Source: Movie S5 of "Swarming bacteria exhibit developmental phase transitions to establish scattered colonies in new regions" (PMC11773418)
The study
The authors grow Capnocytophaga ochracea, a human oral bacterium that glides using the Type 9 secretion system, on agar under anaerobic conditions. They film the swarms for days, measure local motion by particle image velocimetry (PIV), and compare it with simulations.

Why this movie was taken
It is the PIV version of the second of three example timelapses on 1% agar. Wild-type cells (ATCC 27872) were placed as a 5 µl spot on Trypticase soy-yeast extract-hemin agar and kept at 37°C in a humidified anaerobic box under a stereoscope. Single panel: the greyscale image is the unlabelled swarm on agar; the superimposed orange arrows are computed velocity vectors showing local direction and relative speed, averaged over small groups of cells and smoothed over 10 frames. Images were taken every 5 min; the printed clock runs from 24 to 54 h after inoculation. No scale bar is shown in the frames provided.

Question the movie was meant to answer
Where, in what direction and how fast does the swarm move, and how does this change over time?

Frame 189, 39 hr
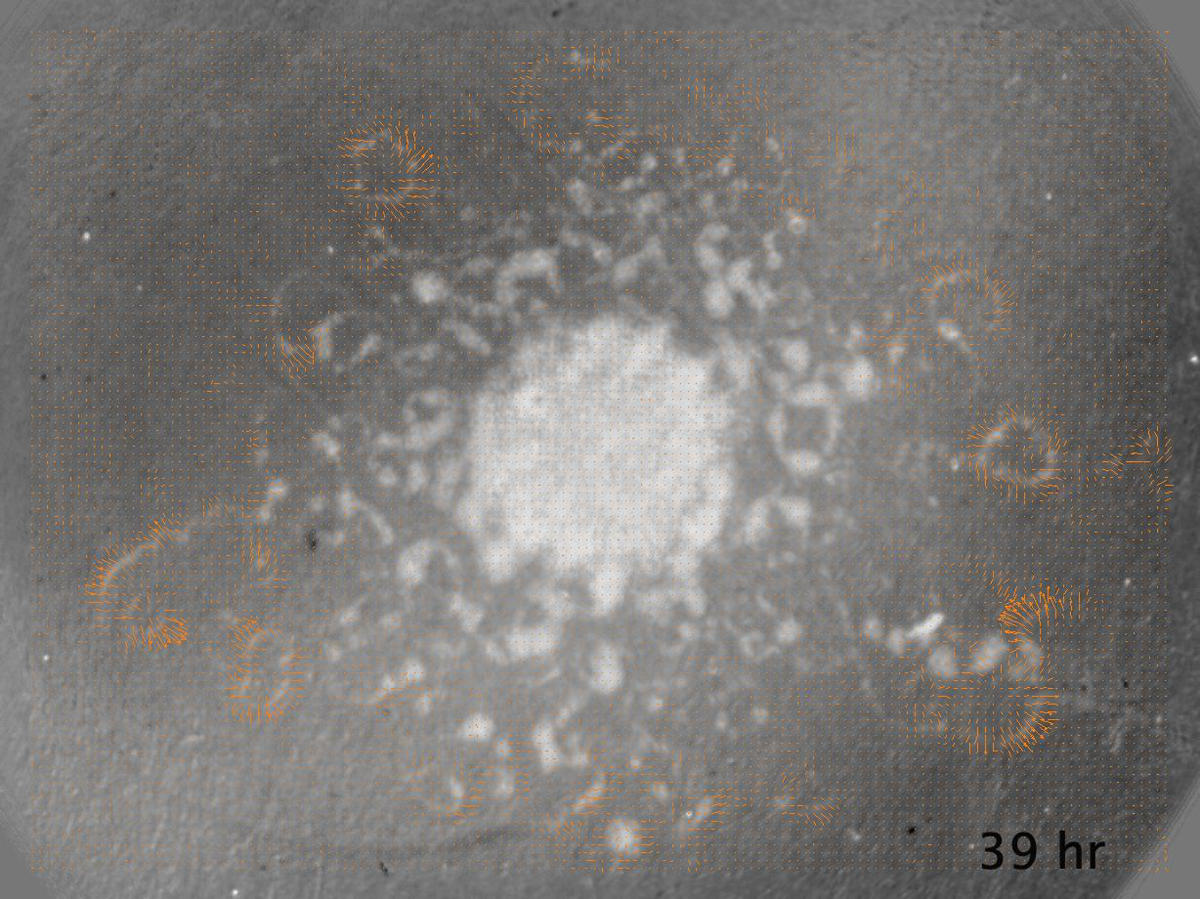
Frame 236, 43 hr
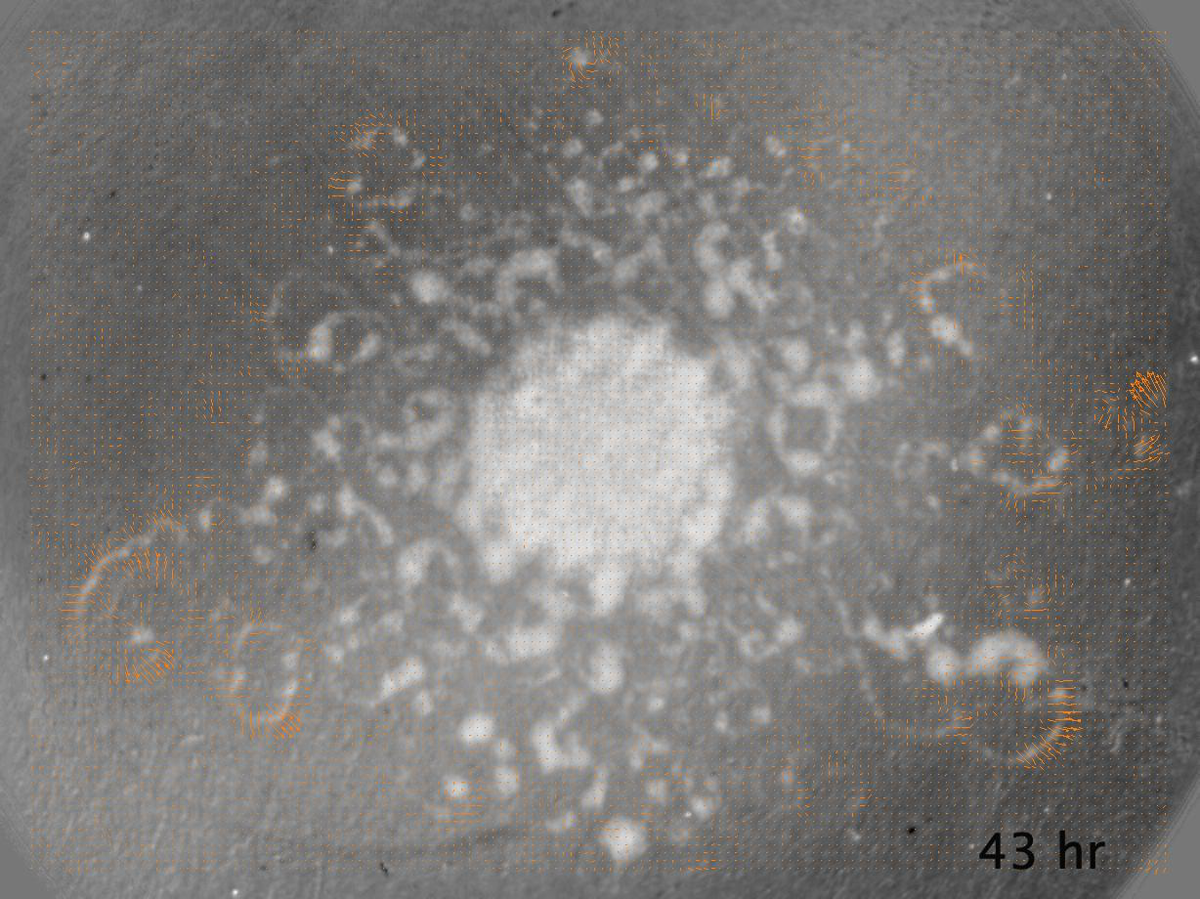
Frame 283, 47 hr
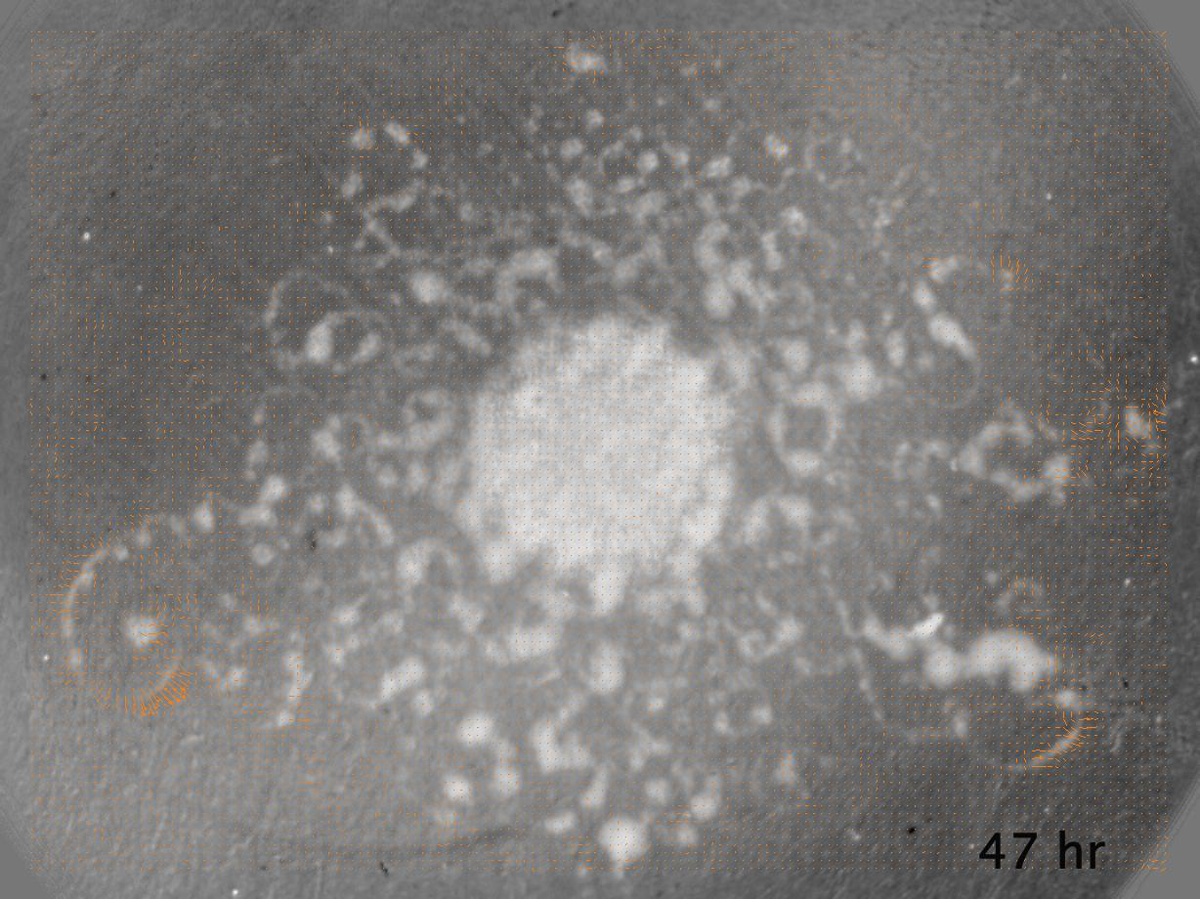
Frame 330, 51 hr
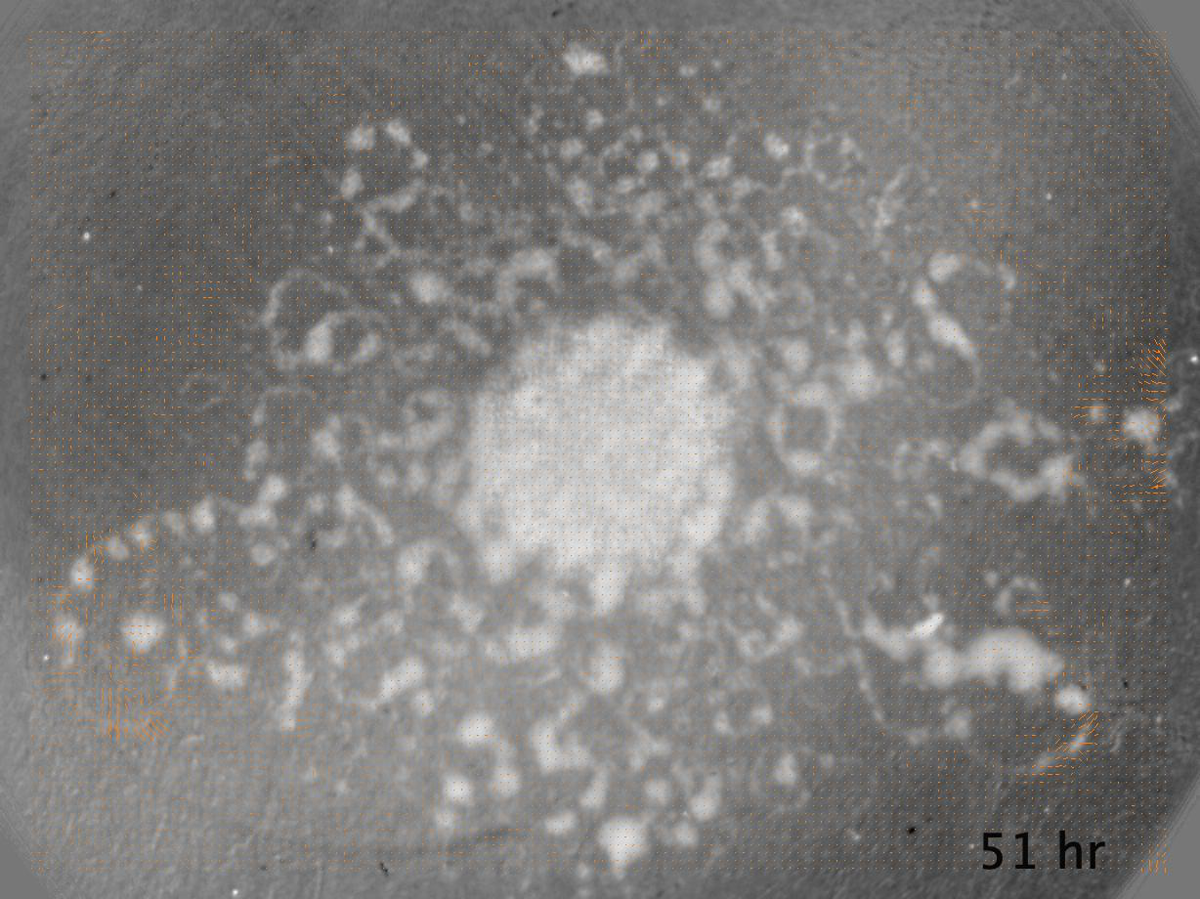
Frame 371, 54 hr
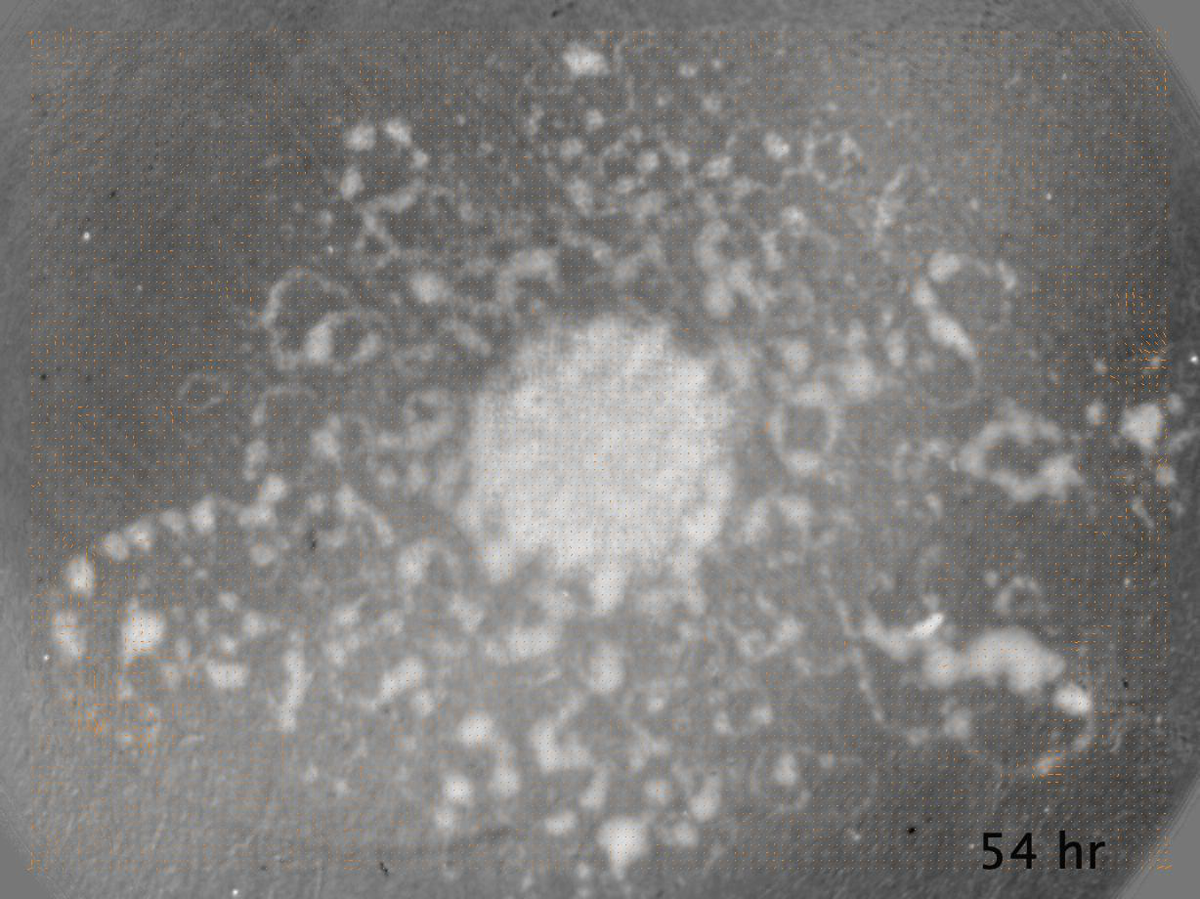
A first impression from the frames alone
A continuous moving rim breaks into a spaced row of beads, starting near the mound and progressing toward the tip. Seen: the rim is smooth while it moves. Beads appear first at the end nearest the mound (about 43 h), then along the row to the outer part by 51 h, with wider spacing outward. They then hold position and brighten with little merging. Inference: the order follows the loss of outward motion, so motion may keep the rim uniform and arrest may trigger a pattern-forming instability, with a wavelength set by local band width or cell density. A capillary (Rayleigh-Plateau-like) breakup of the wet band and aggregation through density-dependent slowing are rival causes.

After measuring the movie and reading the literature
Some colonies are pre-marked in a moving front
In one thin moving front of gliding mouth bacteria, four of six later colonies could already be seen as brighter points about six hours before the row of colonies was complete, and each grew most as its own spot slowed down while the front beside it kept moving.

The limits come first. The pre-marking described here was measured in one rim of one plate. My initial idea, that beads form at kinks in the front, failed its co-location test at three of four frames. Spacing against band width, other agar, and stopping gliding could not be tested.

The left arch of this Capnocytophaga swarm does turn from a thin line into a row of bright beads. It is visible in the raw, arrow-free movie, with no drift or repeated frames. Variation along the rim rises from 0.16-0.19 at frames 190-230 to 0.63-0.68 by frames 300-330. Beads nearest the mother colony are generally first, though the tip bead breaks the order. Spacing rises outward only loosely, and 2 of 7 beads merge.

The moving rim is not uniform. Of six beads in the tracked range, four can be followed back as intensity peaks to frame 212 or earlier, one of them weakly; the other two only to frames 234 and 244. Looking forward, four of six peaks at frame 230 become beads and two vanish; at frame 200 it is two of four. The whole profile resembles the final row better than shifted copies at frames 200, 210 and 230, just misses at 220, and does not before 200.

The proposed link to arrest is half right. At all four measured bead sites the main brightening comes with or after local slowing, though a forming bead may itself look like slowing. What does not fit is a uniform band that stops and then breaks up: sites are partly marked beforehand, and two of four arcs still advance at about 2 px/h at frames 300-320. Rim-zone brightness rises more than fourfold from frame 220 to 340, against simple capillary breakup. What makes a site bright, and the share of gathering versus growth, are untested.

A second plate (S1) shows base-first beading in two rims by eye; S3 was not resolved.

The authors already report strings of microcolonies, non-simultaneous slowing and breaks in moving fronts. Their Fig 3D shows a beaded base with a smooth moving crest, and their model uses density-dependent slowing. Figs S5 and S7, for this plate, skip the beading interval. What is left as new is a modest time course: four of six colony sites visible in one moving front. The next test is many rims at higher magnification.

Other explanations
1. Reader's: arrest triggers the instability. For: main contrast rise with or after local slowing at 4 of 4 bead sites, in similar order. Against: 4 of 6 bead sites are pre-marked while the rim moves; 2 of 4 arcs still move after beads exist; irregular spacing. In a local form, where slowing amplifies existing peaks, it merges with the best explanation; as arrest of a uniform rim, about 12%.
2. Kinks between lobes seed beads. For: 3 of 3 dents at frame 230 become beads. Against: co-location test fails at 3 of 4 frames. About 30% as part of the best explanation.
3. Capillary (Rayleigh-Plateau-like) breakup. For: beads on a thread. Against: rim-zone brightness over background rises from 2.3 (frame 220) to 10.7 (340), so not a fixed volume; the zone includes some interior. About 5%.
4. Uniform deposition plus faster growth at random sites. For: overall brightening; 2 of 6 beads not pre-marked by 230. Against: persistence of 4 peaks. About 15%.
5. A faint second wave inside the arch triggers beads on contact. It fades before contact on most lines; coincidence near 68 deg not excluded. About 5%.

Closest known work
PMC11773418 (source, opened): nearest. Same: waves break into strings of microcolonies; local density-dependent slowing in the model; Fig 3D still with beaded base and smooth crest. Left as new: a time course along one rim, 4 of 6 bead sites visible as peaks by frame 230, and arcs moving after beads form.
PMC8481357 (opened at keyword passages only): Flavobacterium johnsoniae gliding cells self-assemble into microcolonies that move and merge under oil. Same: gliding-dependent microcolonies. Differs: no beading front in the passages read.
Not opened (search openings only): PMC7807042 and PMC7918930 (F. johnsoniae spreading colonies); PMC8759663 (chemotactic Enterobacter aggregates). Search for fronts breaking into spots returned nothing relevant; chemotactic ring-to-spot patterns are recalled only.

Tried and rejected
Overlay, drift and spliced frames as causes (rejected). My first claim that beads form at kinks: failed its co-location test at 3 of 4 frames and withdrawn from title and main claim. My first claim that outer beads form wholly without slowing: withdrawn, since their main rise comes with or after slowing. Bead spacing increasing outward: weak, n=6. Spacing against band width, other agar or humidity, and stopping gliding after rim formation: not run or not possible here. Two scripts failed on three-channel frames, fixed in a check. A check was saturated and partly covered by the clock; only one bead usable. The DP ridge jumps onto beads after about frame 240, so per-site tracks were used for speed. No micrometre conversion, as the scale bar was not calibrated.

